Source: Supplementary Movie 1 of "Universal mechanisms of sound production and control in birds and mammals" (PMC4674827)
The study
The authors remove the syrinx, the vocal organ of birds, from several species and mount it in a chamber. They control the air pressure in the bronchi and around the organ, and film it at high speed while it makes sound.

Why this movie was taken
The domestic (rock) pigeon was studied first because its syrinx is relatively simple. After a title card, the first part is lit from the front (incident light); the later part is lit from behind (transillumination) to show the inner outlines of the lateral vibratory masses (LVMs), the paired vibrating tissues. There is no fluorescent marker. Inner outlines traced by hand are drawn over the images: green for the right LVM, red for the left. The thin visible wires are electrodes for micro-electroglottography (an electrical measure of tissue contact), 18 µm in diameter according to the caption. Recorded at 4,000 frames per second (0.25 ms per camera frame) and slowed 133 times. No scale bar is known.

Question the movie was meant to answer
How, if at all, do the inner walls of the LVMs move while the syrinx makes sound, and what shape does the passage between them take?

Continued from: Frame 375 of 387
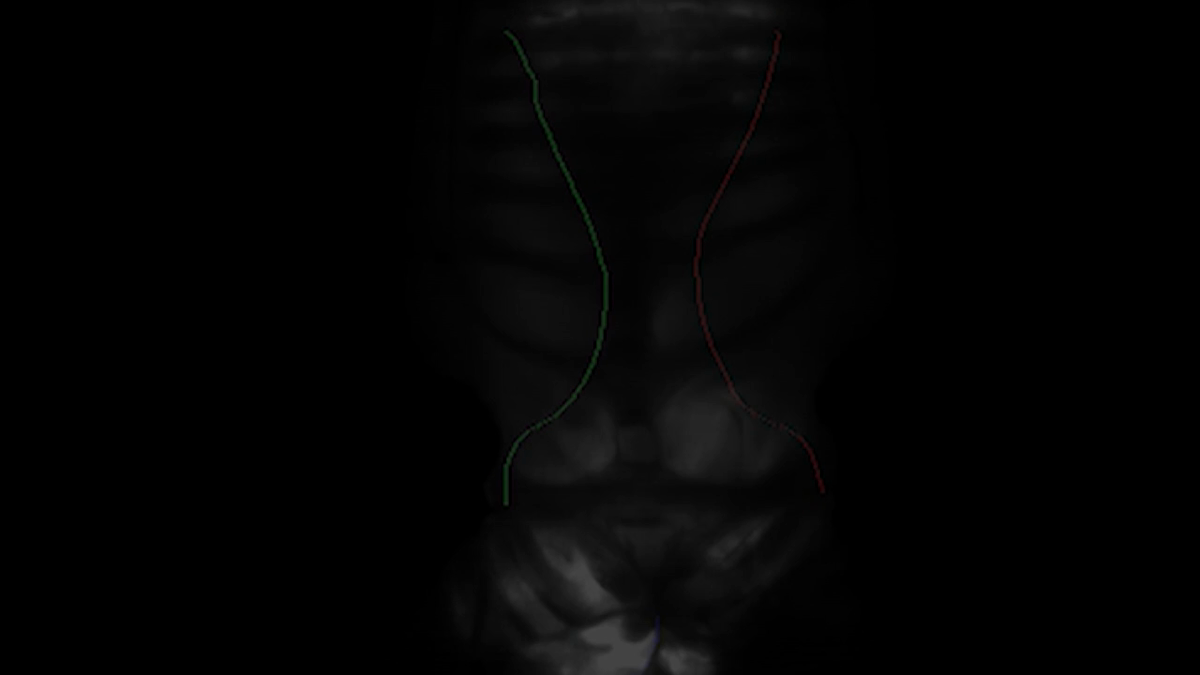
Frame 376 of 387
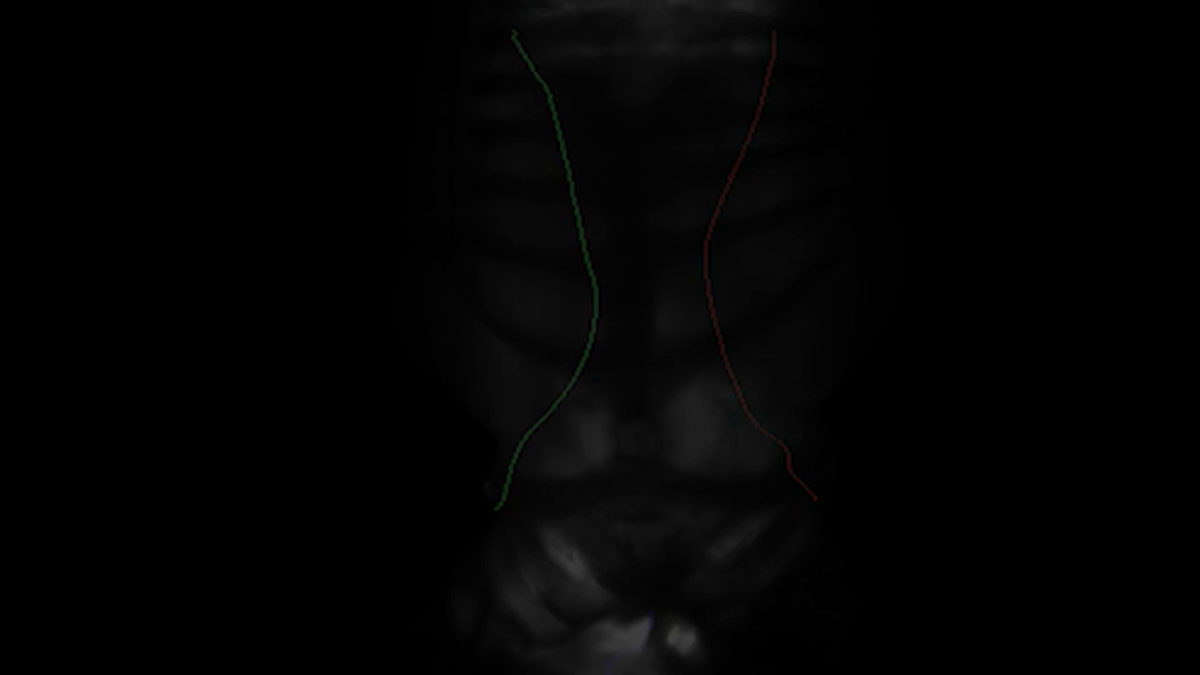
The LVMs are still parting: the traced passage widens by roughly a quarter at its narrowest level, so tissue recoil has not yet halted the opening. This step spans a skipped camera frame, so it covers about 0.5 ms and the pace is much the same as before. The two masses withdraw from the midline by about equal amounts here, which suggests their unequal excursion comes mainly from other parts of the stroke.

I said the narrowest level was drifting toward the bronchi. This step supports that only on the right, where the most medial point sits closer to the bronchi, while the left's sits closer to the trachea. Hand tracing could account for either, so the switch to the diverging closing shape has not clearly begun.

The lit patch beside the midline on the right narrows although the outlined passage there grows, so transmitted light is an unreliable measure of gap width. The right bronchus's presumed medial wall swings farther outward, consistent with air still escaping and bronchial pressure falling.

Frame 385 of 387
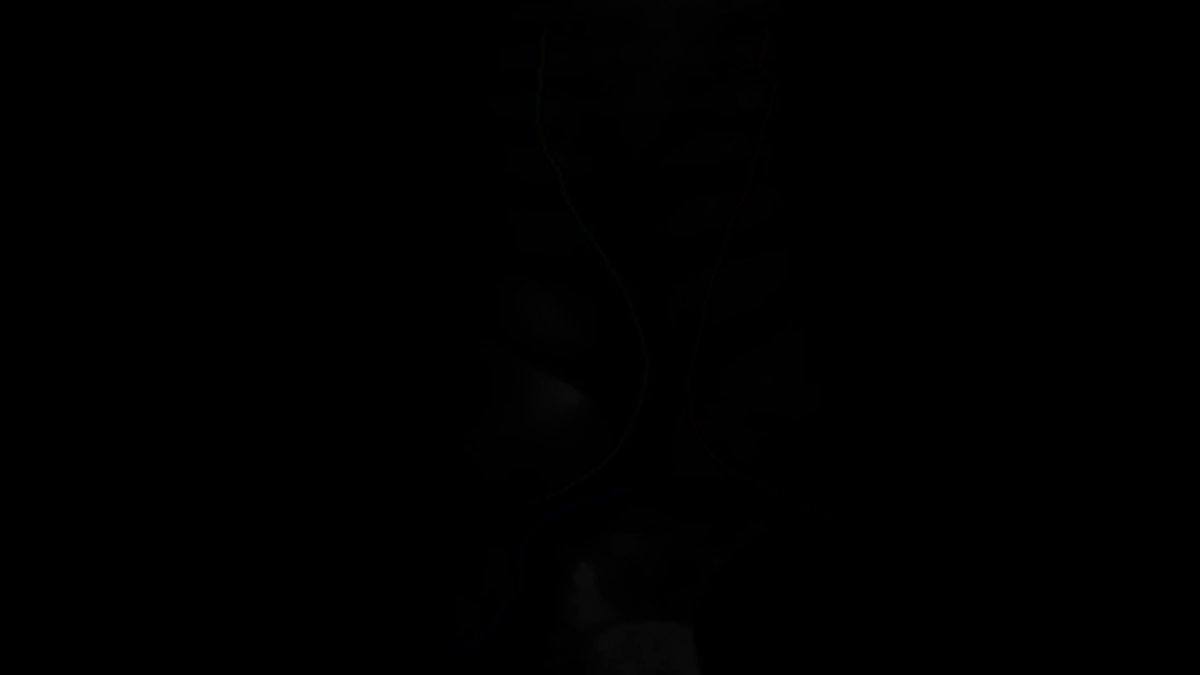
The LVMs reach their widest opening and then turn inward, and the passage takes the diverging shape that had not clearly begun in my last note. The gap grows only slightly for about 1 ms, then shrinks to roughly a third of its maximum over a little more than 1 ms, closing faster than it had opened. The narrowest level moves from the tracheal side of the fork to its bronchial side. In mammalian vocal folds, this shape lowers wall pressure during closing and, with recoil, helps draw the folds together; that probably applies here.

The right LVM leads, reaching the midline while the left lags. A narrow gap remains, so contact is not shown this time. The outer patch on the right brightens despite the fade as the midline strips dim, suggesting thinned or tilted LVM tissue.

The right bronchus's presumed medial wall swings out almost to the right LVM's lower end and stays there, consistent with bronchial pressure still low before closure lets it rebuild.

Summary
The isolated pigeon syrinx sustains vibration without nerve commands, so imposed pressure and flow probably power it. In front light (frames 38–155, about 29 ms at 0.25 ms per frame on average), the ringed tracheal wall swells, the bulge spreads toward the bronchi, and the waist collapses within about 1 ms, repeating near 190 Hz. Backlighting (from about frame 155) shows thin windows in an opaque, probably cartilaginous frame. Tracings, fading in from frame 245, show the LVMs parting, closing to touch or nearly touch for about 2 ms, then peeling apart from the bronchial end. This cycle takes about 26 frames (6.5 ms, near 150 Hz); the early backlit rate was about 170 Hz, so conditions or playback may differ between parts. Movie frames are repeated and skipped at regular intervals, so single steps are uncertain by one camera frame while cycle averages hold. The bronchi swell during contact and separate during opening, suggesting that pressure builds behind closed LVMs and falls as air escapes. Neither pressure nor airflow is shown. Both fades are edits, so the end of vibration was never seen.

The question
The movie answers the question clearly for motion and partly for mechanism. The inner LVM walls oscillate toward and away from each other, with a wave running from bronchi to trachea. The passage converges toward the trachea while opening (frames 258–296, 367–376) and diverges while closing (frames 225–258, 376–385). Frame 296 shows the flared, converging shape; frame 385 shows the narrowing displaced bronchially, with a gap remaining. Near contact appears in frames 258–367. This resembles mammalian vocal folds, whose passage also goes from convergent to divergent while open (PMC11851932), and argues against a purely aerodynamic whistle. Untraced strips in frames 163–225 only hint at it. Hand tracing and a single projection leave sealing unproven, and energy transfer is inferred.

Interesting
First, the unidentified third traced line, probably the right bronchus's medial wall, swings outward as the LVMs near their widest, reaches the right LVM's lower end during closing, and returns during contact (frames 296–385). It may form a second constriction that affects flow. I am fairly sure of the motion, less of the identity. Histology, bronchial pressure recording and stiffening that wall would test it.

Second, the left LVM moves about a fifth farther than the right and usually reaches the midline up to 1 ms later, yet both share one frequency. Airflow or tissue coupling may entrain unequal masses. Confidence is moderate, because mounting or tracing could bias it. Compare several birds, remount them, and alter tension on one side.

Third, the outer bulge travels from trachea to bronchi, opposite to the inner wave, while the frame shifts lengthwise. Displaced LVM tissue or tracheal pressure swings could drive it, and the compliant wall might affect sound. The motion is clear; its cause is a guess. Synchronised inner and outer imaging with tracheal pressure, before and after splinting the wall, would test it.

